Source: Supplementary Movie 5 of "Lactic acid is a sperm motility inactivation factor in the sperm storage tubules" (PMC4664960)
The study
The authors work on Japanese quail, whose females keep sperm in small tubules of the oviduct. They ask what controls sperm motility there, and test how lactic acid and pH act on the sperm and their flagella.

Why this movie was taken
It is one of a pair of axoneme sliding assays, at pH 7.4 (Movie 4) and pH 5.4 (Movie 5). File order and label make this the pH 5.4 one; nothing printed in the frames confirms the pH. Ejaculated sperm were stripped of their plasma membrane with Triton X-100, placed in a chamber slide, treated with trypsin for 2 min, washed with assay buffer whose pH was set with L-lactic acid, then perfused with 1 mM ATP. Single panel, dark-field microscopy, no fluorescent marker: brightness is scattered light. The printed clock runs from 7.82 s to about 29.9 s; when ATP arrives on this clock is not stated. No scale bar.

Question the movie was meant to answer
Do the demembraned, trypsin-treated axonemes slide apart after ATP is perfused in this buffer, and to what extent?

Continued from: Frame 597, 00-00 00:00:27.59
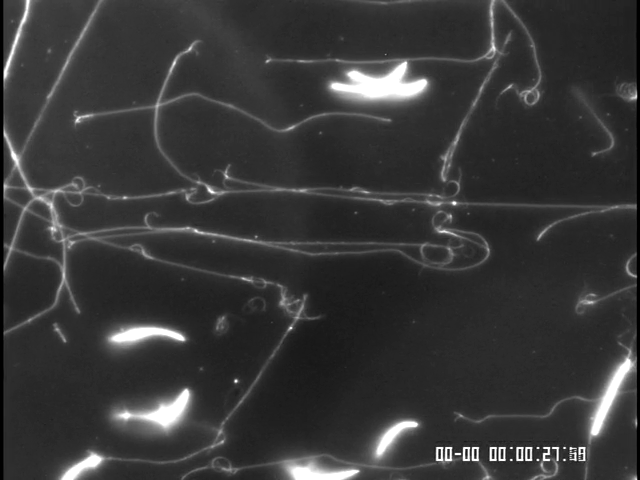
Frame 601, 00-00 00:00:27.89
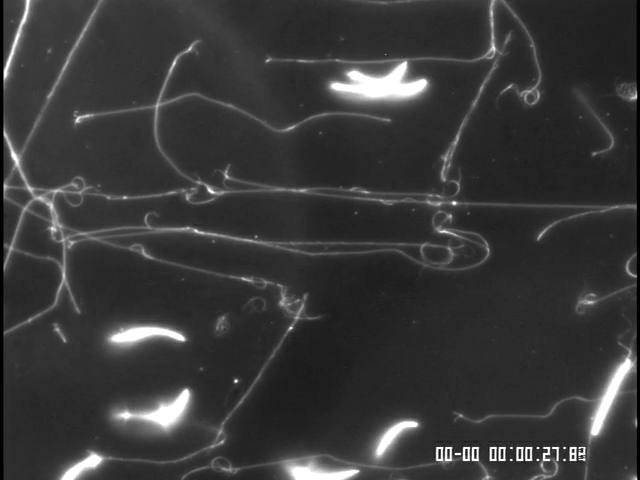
The bundles show no doublet sliding in this step, which probably lasts only about 0.13 s because the blurred clocks fit 27.69 and 27.82 better than 27.59 and 27.89. The paired bundles, the ring and chord at the looped end, and the curved free end to their right all hold their positions. At the few micrometres per second of slower axonemes a doublet would move only around half a micrometre, so dynein is barely tested.

Only one of the finest loose fibres seems to stir. The wisp above the tuft near the right-hand upright head briefly stands out as a thin upright line, then fades, while the faint curl inside the loop stays as it was. The wisp is close to the detection limit, and a passing haze alters contrast near the tuft, but to-and-fro change without lasting lengthening fits thermal flexing through the focal plane better than dynein extruding a doublet. The case for weak or blocked sliding, and its unresolved cause, are unchanged.

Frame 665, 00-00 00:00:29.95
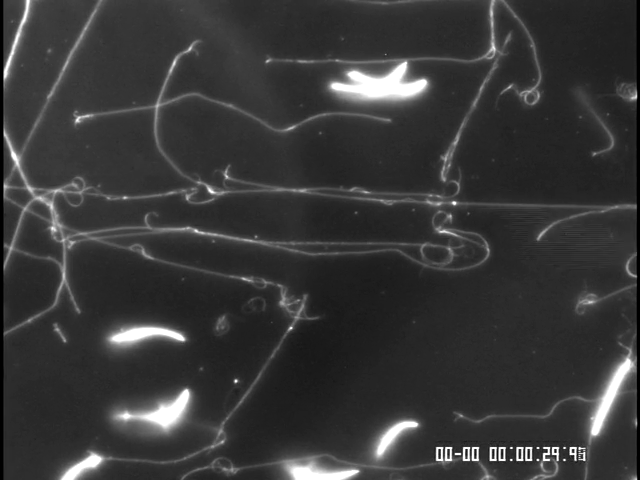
The axonemes finish the clip with their main bundles intact and show no doublet sliding over these last 2.1 s or so. Dynein at sea urchin rates would have carried a doublet well over 8 µm, yet the paired bundles, the forked strand and the oblique thread keep their ends and overlaps. The hook, side loop and detached coil also hold their shapes, so neither flow nor motor force is visibly acting on them. The finest filaments of the frayed tuft change only faintly, within what thermal flexing or focus would give.

If flow near 14 s delivered ATP, about 16 s have produced only early, local sliding and fraying, nearly all of it within about four seconds of the flow. The matched pH 7.4 axonemes, after a similar jolt, come apart into clusters of fine curls along many bundles and go on changing for more than 10 s. Low pH therefore probably restrains dynein, perhaps by slowing its ATPase or stepping, and in stored sperm this could help keep flagella quiet. With one movie per pH, a difference in digestion or adhesion is not excluded, and returning these same axonemes to pH 7.4 would be the direct test.

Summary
These quail sperm are reduced to heads and flagellar axonemes. With the membrane gone and nexin links presumably cut by trypsin, ATP-driven dynein should make doublets telescope from the bundles or curl away instead of bending the flagellum.

From 7.82 to about 13.8 s the axonemes lie still, some already forked or hooked. This is probably a pre-ATP baseline. Between about 13.82 and 14.89 s loose lengths shift together and some pull straight, as expected of perfusion flow, which probably carries the ATP. From about 15 to 18 s the changes become local: free ends coil or splay into finer filaments, strands peel from two bundles to leave a chord and a side loop, and a short segment travels about three quarters of a head's length along the long straight thread in about 1.8 s. Limited dynein sliding is the likeliest cause, with elastic recoil of loosened strands adding to it. From about 18 to 20 s only frayed tips and one tangle rearrange. At about 20.2 s one strand beside the right-hand upright head bows in a single step, and from then to 29.95 s the bundles hold still.

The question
The axonemes slide apart only a little. Local sliding probably occurs within about four seconds of the perfusion jolt, but most long bundles stay whole. The still intervals from 20.3 to 29.95 s would have revealed sliding at rates known from sea urchin (about 25 to 32 µm/s) or even the few µm/s of bull sperm (PMC4749303). The matched pH 7.4 movie answers the main doubt. After a similar jolt its axonemes break into clusters of fine curls along many bundles; four to six seconds later they are changing about five to seven times as much as these, and they are still changing after 12 s, when these are back to their level before the flow. The method therefore works, and low pH is the likeliest reason for the difference. ATP arrival is still inferred, the pH is not printed, and one movie per pH cannot exclude differences in digestion or adhesion.

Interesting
First, separation is brief and local, then stops. Dynein might act until acid exchange is complete or remaining links arrest it, or flow might release stored tension. The segment kept moving after nearby specks were still, which favours dynein for that event; the peeling front covered a head's length in about 0.2 s, probably too fast for stepping. My confidence is moderate for the first and low for the second. Perfusing the same buffer without ATP, then with ATP plus vanadate, would separate them; returning to pH 7.4 would test reversibility.

Second, many freed strands hold tight curls in nearly still fluid, and coiled ends are also present at pH 7.4 before perfusion. Doublets or accessory fibres may have intrinsic curvature once released. I am confident that the curls persist, but not which structure forms them. Tubulin labelling and electron microscopy of the same strands could identify it.

Third, beaded, coiled strands beside the right-hand upright head and at the top of the oblique thread are intact until the flow, then lose their bright beads between about 15 and 18 s, leaving thin zigzag or tangled threads. Mitochondrial sheath may be unravelling or washing off, exposing the midpiece axoneme; refocusing is an alternative. My confidence is moderate to low. A mitochondrial antibody, with focal stacks before and after perfusion, would test it.

